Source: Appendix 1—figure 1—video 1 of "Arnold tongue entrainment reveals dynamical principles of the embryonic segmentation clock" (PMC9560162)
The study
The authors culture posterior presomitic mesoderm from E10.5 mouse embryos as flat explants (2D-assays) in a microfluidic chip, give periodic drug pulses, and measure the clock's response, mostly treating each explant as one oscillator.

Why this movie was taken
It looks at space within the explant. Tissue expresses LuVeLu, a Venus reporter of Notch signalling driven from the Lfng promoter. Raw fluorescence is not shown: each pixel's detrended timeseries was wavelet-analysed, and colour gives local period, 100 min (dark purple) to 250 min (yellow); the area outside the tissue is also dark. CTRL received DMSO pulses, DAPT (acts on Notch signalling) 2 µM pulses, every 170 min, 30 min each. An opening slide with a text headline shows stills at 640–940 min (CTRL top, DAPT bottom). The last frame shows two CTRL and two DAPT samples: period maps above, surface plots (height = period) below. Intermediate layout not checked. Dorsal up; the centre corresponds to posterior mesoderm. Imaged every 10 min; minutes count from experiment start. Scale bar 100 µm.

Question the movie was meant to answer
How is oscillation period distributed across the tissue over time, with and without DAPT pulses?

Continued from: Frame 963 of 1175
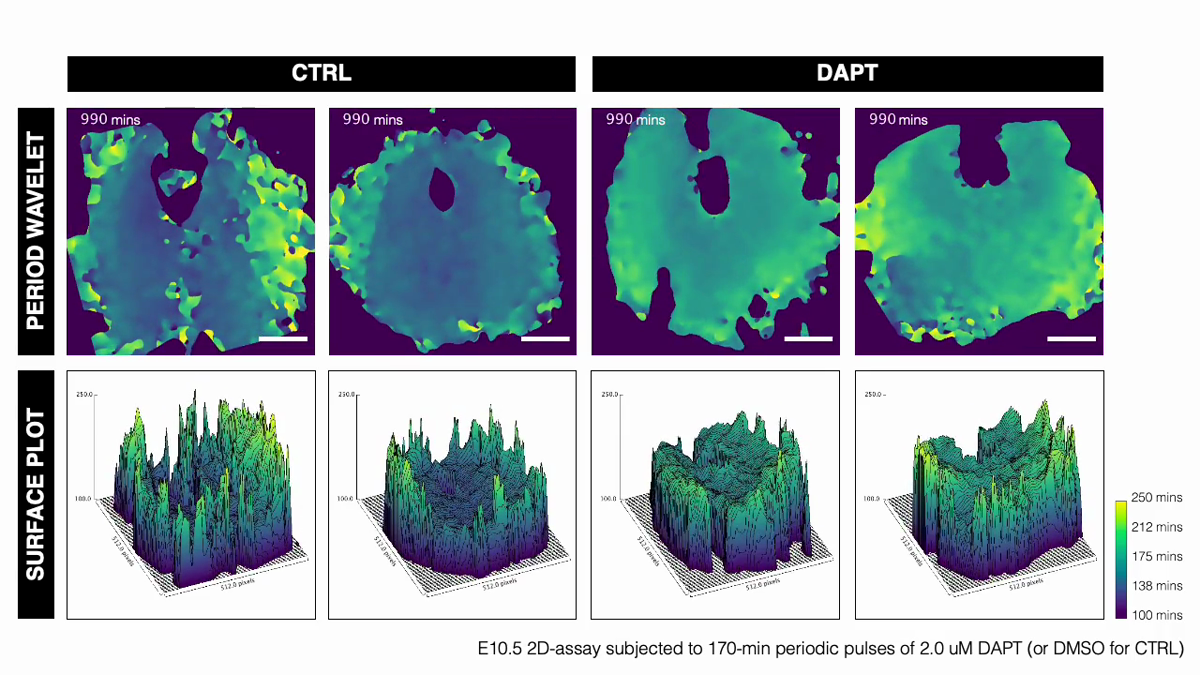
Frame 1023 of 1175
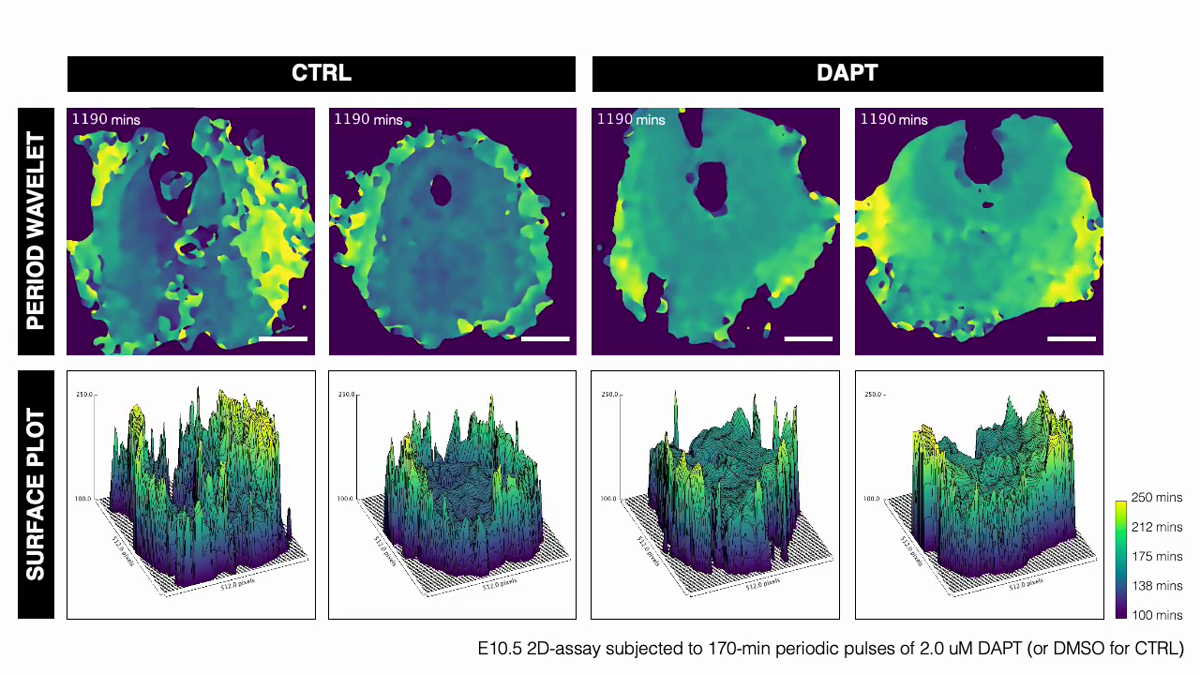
Flank cells in the first control keep slowing during this replayed interval, 990–1190 min. On the flank that slowed first this happens mostly in place: scattered patches fill in and merge into broad areas near 220–250 min, while the border with the interior moves inward by only about 10 µm. On the other flank slow tissue still advances, its inner edge moving roughly 50 µm inward. In the second control, the sharp border along one flank shifts inward by less than 20 µm as tissue outside it slows. The slowing thus stalls on some flanks and not on others, perhaps where the remaining interior still holds posterior-like cells with a clock near 130–155 min.

Pulsed flanks slow more smoothly, to about 200–240 min, beside interiors near 165–180 min in the smaller explant and 175–200 min in the fuller one. In the fuller DAPT explant, part of the former lagging region is still faster at 990 min (about 145–170 min), joins its neighbours by about 1100, then reaches roughly 185–200 min. It passes the 170-min drive without pausing there, suggesting maturation rather than late capture by the pulses. Faster tissue remains around the notch. If the recording ends here, these last estimates rely mainly on earlier cycles.

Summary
Presomitic mesoderm cells each run a Hes/Her feedback clock, reported here through Lfng-driven LuVeLu. Notch signalling helps neighbours stay in step and, in other work on such explants, peripheral cells slow and stop while central cells keep their pace [PMC4752819]. At 0 min, interiors of the two controls and the fuller DAPT explant cycled at about 120–160 min; the smaller DAPT explant was measurable only in a crescent. Measurable tissue spread past a slow arc that stayed in place, appeared in the first control as strongly as with DAPT, and largely faded in the controls, so it may be partly an analysis effect.

From about 330 min, pulsed tissue slowed unevenly, reaching about 175–195 min in most places by 520–590 min, at or somewhat above the 170-min drive, while control interiors stayed near 130–145 min. Fast pockets remained in pulsed tissue, then blended gradually into smoother gradients between about 650 and 1000 min. Flanks slowed in both conditions, from about 700 min in the first control and more widely after 780 min. By 1190 min they reached about 220–250 min in three explants, less in the second control, probably as cells matured or stopped cycling.

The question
Partly answered. Period is not uniform in either condition. Control interiors stay near 130–155 min, with slower margins that become clear after about 700–780 min. DAPT pulses shift interiors upward, to about 155–195 min, without erasing the faster centre and slower periphery. The gradient is therefore shifted, and late on it is shallow across the smaller DAPT explant's interior (about 165–180 min), rather than replaced by one period.

The stills at 640–940 min (frame 153) and the maps at 1190 min (frames 660 and 1023) show this best; 320–330 min (frames 402 and 765) shows the still uneven early state. The limits are two explants per condition, periods read from a colour scale to within about 10 min, insecure wavelet estimates at edges and recording ends, and no phase information, so locking itself is inferred. In a companion pulsed explant LuVeLu peaks about every 170–180 min centrally and 180–195 min laterally, which agrees with a shifted gradient.

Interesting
1. In the fuller DAPT explant, a patch stayed near 130–140 min while neighbours slowed to about 175–195 min (about 330–640 min), then closed the gap slowly until about 1000 min. Its cells may have resisted entrainment, or both rhythms may coexist there. Moderately sure of the split, unsure of its cause. Test: track single cells, compare their phase with the pulses, and vary DAPT dose.

2. In the smaller DAPT explant, fast islands slowed while tissue between them sped up, nearly meeting at about 160–170 min by 780 min. Notch coupling could pull neighbours to a compromise, as mixed presomitic cells settle on an average frequency in other work [PMC4752819], or the wavelet could be merging rhythms. Low confidence. Test: inspect raw traces and full wavelet spectra, then pulse dissociated cells.

3. Late flank slowing was patchy in controls but smoother with DAPT. Pulses might keep maturing cells coherent as they fall behind the drive. Low confidence with so few explants. Test: map phase coherence and wavelet power in more explants, then stain for Mesp2 to judge maturation.

